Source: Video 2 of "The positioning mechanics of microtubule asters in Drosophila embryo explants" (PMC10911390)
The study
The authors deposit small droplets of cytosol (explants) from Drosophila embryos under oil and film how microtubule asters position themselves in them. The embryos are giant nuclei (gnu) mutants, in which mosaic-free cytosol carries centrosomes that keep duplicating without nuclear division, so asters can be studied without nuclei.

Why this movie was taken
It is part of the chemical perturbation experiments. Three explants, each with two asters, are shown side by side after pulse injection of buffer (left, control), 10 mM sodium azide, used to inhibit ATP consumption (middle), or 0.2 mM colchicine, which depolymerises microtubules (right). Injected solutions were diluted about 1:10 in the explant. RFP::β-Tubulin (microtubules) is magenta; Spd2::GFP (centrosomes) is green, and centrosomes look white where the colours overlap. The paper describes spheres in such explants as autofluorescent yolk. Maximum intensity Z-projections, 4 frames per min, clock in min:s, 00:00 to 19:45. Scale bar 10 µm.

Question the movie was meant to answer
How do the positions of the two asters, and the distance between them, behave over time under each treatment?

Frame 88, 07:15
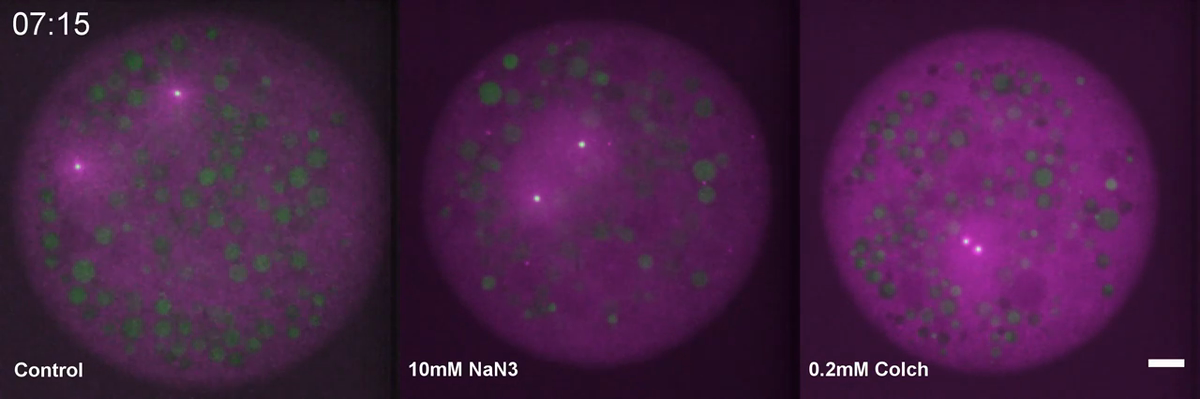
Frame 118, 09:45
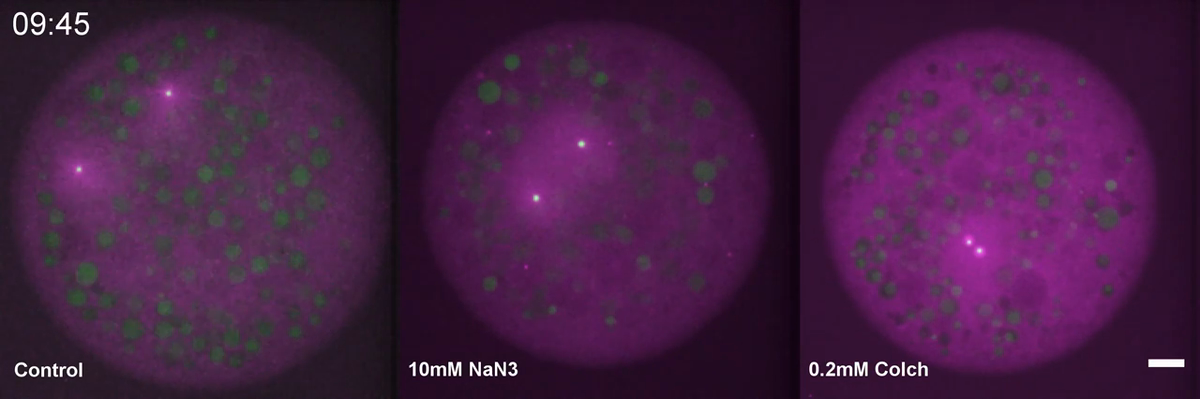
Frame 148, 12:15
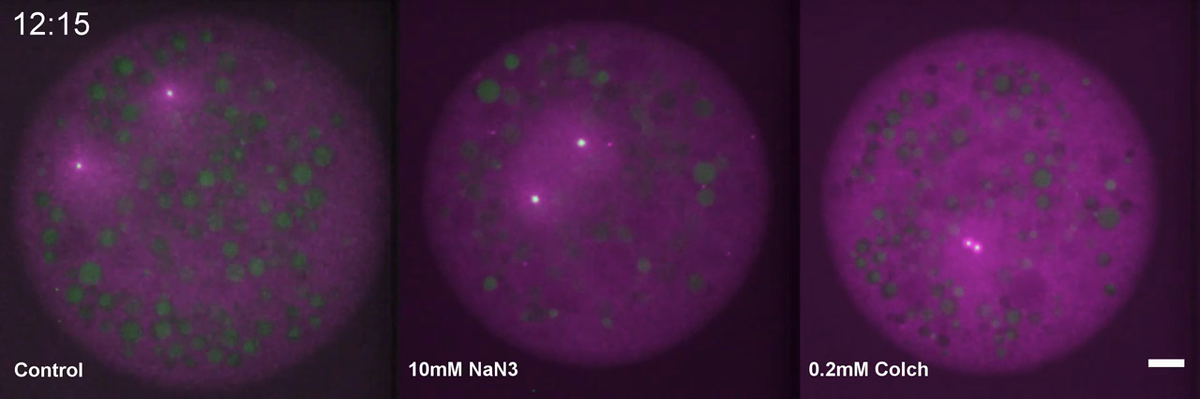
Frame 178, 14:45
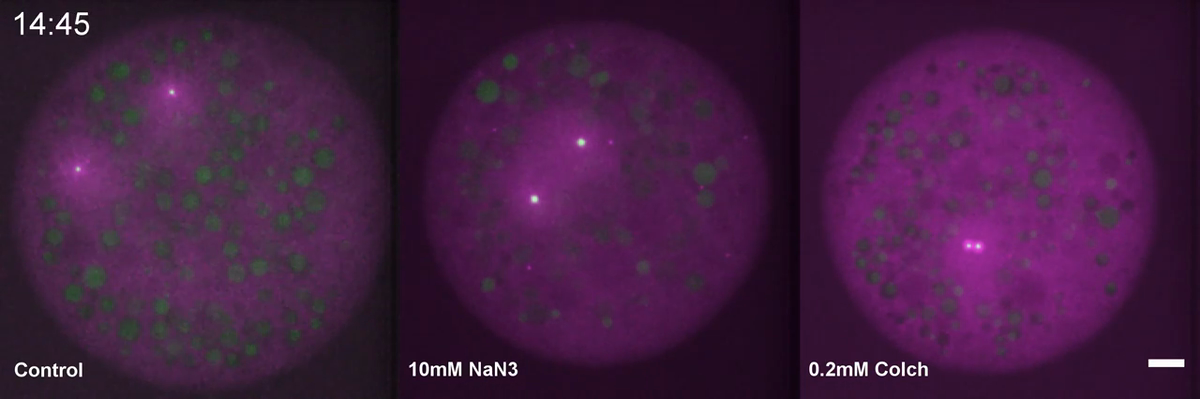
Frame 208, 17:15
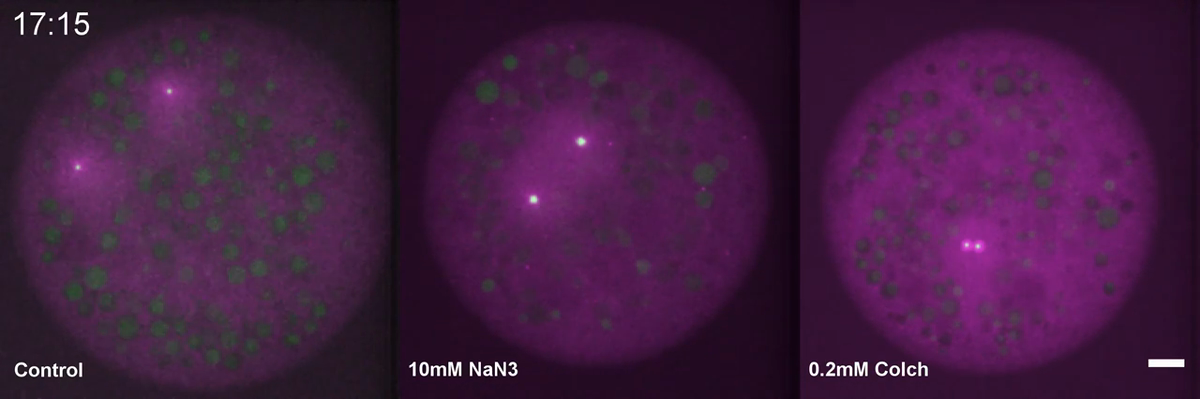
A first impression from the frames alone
Spd2::GFP centrosomes grow and brighten under azide after the asters have almost stopped moving. Seen: the azide foci dim early, then become clearly larger and brighter from about 06:00 to the end. Earlier measurements in the notes put this at nearly two-fold in signal. Control foci fade slightly and colchicine foci change little. Yolk autofluorescence in the same channel of the azide explant fades over the same period, which argues against a global rise in gain or illumination. Known: centrosomal Spd-2 levels depend on phosphorylation and on exchange with cytosol. Inference: falling ATP may slow removal of Spd2 or shift the kinase/phosphatase balance, or the cytosol may have stalled in a state that favours scaffold growth. Either way, low ATP stops movement but not pericentriolar assembly.

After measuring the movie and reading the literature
Centrosomes keep growing after azide treatment
In the one filmed droplet of fly-embryo cytoplasm given sodium azide, both centrosomes first lost and then steadily regained the protein Spd2, ending more than twice as bright as at their dimmest point; centrosomes in some azide-free droplets also brighten, so azide is not shown to be the cause.

The deciding test could not be run: no other movie contains azide. The result is two centrosomes in one explant, sharing one cytosol.

Spd2 is a scaffold protein of the pericentriolar material, the layer around centrioles that nucleates microtubules. The source paper uses it only to mark aster position. In the azide explant of Video 2, 2 of 2 centrosomes start bright, lose 35-46% of their Spd2 signal in 3-4 min, then regain it until filming stops. From minimum to end the signal rises 2.4- and 2.7-fold, at any reasonable aperture. Relative to the first frame the gain is only 1.4-1.6-fold. Apparent width goes from about 1.3 to 2.2-2.4 um, inflated by display saturation, but faint-edge area also doubles. Buffer foci fade (2 of 2); colchicine foci rise 1.2-1.4-fold.

Imaging effects do not readily explain it. Yolk and background in the same channel fade. Some yolk blurs, so optics are not perfectly stable, but two red specks stay narrow once clear of the aster, and refocusing would shrink a spot.

Whether azide is the cause is open. In Video 3 centrosomes in 2 of 2 azide-free explants rise 1.4-fold (saturated) and 1.7-fold, then decline; one of two in Video 4 re-rises about 1.3-fold, also saturated. Both movies involve laser ablation, so these may be responses to it. Against them, 0 of 3 centrosomes in Video 1 and 0 of 2 in the buffer explant rise. The azide rise is larger and unreversed, yet slows in the last 3 min, as it might before an ordinary peak.

Mechanism is inference. Fly Spd-2 and Polo rise and fall each S-phase. Moderate Cdk/Cyclin activity promotes growth, high activity ends it, and slower activation prolongs it. A cytosol stalled below the switch-off would keep loading Spd2. Hypoxia concentrates Polo at fly embryo centrosomes, and azide imitates hypoxia in oocytes. Reduced force-driven shedding is weaker, since colchicine should then give as much growth.

The contrast of stopped movement with continuing assembly is not supported as an azide effect: the azide pair reaches 19.7 of 21.8 um by 6 min, and the buffer pair plateaus at the same time. ATP was not measured.

The paper's azide text passages and Figure 4A give only distances, and no other figure plots Spd2 intensity. The nearest result, Polo accumulation in hypoxia, makes this at most a new case of a known kind. The decisive test is Spd2 intensity in the authors' raw azide stacks (n=3-4 per dose) against buffer.

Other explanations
1. Ordinary Spd2 rise unrelated to azide (40%). For: Video 3, 2 of 2 azide-free explants rise then fall (9622 to 13711, saturated; 6279 to 10665); Video 4 b 6789 to 9024 (saturated); the early azide loss resembles Video 1's freshly split pair; the azide rise slows late. Against: azide rise is larger and unreversed; the buffer pair of the same movie never rises. Videos 3 and 4 include laser ablation, so their rises may be a response to it.
2. Focus or projection change (7%). For: many azide yolk spheres blur, one sphere's contrast falls 57 to 17; yolk texture falls in colchicine too. Against: refocusing should narrow a spot and defocus should dim it; here signal and width rise together. Two red specks stay about 3.3-4.1 px once clear of the aster (s2 reads 7.4 then 5.4 px in the first 2.5 min) while foci nearly double.
3. Gain or saturation (3%). For: peaks near 250. Against: background and yolk fall, low-threshold area rises.
4. Less removal of PCM by motors or microtubules (about 15%, counted within the azide effect). For: in worms pulling forces help disassemble PCM. Against: colchicine, which should also remove such forces, gives only 1.2-1.4x; azide aster contrast matches control roughly after 6 min.
5. Yolk autofluorescence: rejected, yolk dims.

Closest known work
Nearest, PMC2761730 (opened): GFP-Polo becomes more intense at centrosomes and kinetochores of hypoxic Drosophila syncytial embryos; azide mimics hypoxia for filaments in oocytes. Same: respiratory block, fly, more of a PCM regulator at centrosomes. Differs: Polo not Spd2, metaphase-arrested embryos, CO2 not azide for the embryo result. What is left as new: Spd2 signal and apparent size rising for about 15 min in a nucleus-free azide explant (n=1).
PMC10898259 (opened): Cdk/Cyclin level sets PCM growth rate and period; Spd-2-Cdk20A stays elevated. Same protein and species; cycling embryos, no azide.
PMC9156973 (opened): Spd-2 and Polo rise and fall each S-phase. Explains an azide-free rise; no metabolic block.
PMC5829501 (opened): PP2A and pulling forces disassemble worm PCM. No ATP manipulation seen in the passages.
PMC6733597 (search opening only): Spd-2/Polo/Cnn feedback.
PMC3030593 (search opening only): dynein cargo moved to poles by NDGA, a different drug.
My searches found no report of Spd2 or PCM enlargement after azide.

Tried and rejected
Global gain, bleaching and yolk autofluorescence: wrong direction. Pure saturation: low-threshold area grows. Aperture artefact: holds at 5, 7 and 9 px. Simple refocusing: foci broaden while two specks do not. Azide as sole cause: weakened by azide-free rises in Videos 3 and 4. Unlimited growth: dropped, the slope falls in the last 3 min. Growing aster: azide ring contrast falls early then levels, 1.81 to 1.47 at 8-14 px. Centrosomal tubulin rise specific to azide: dropped, colchicine shows it too. Searches for azide or anoxia with PCM found nothing direct.

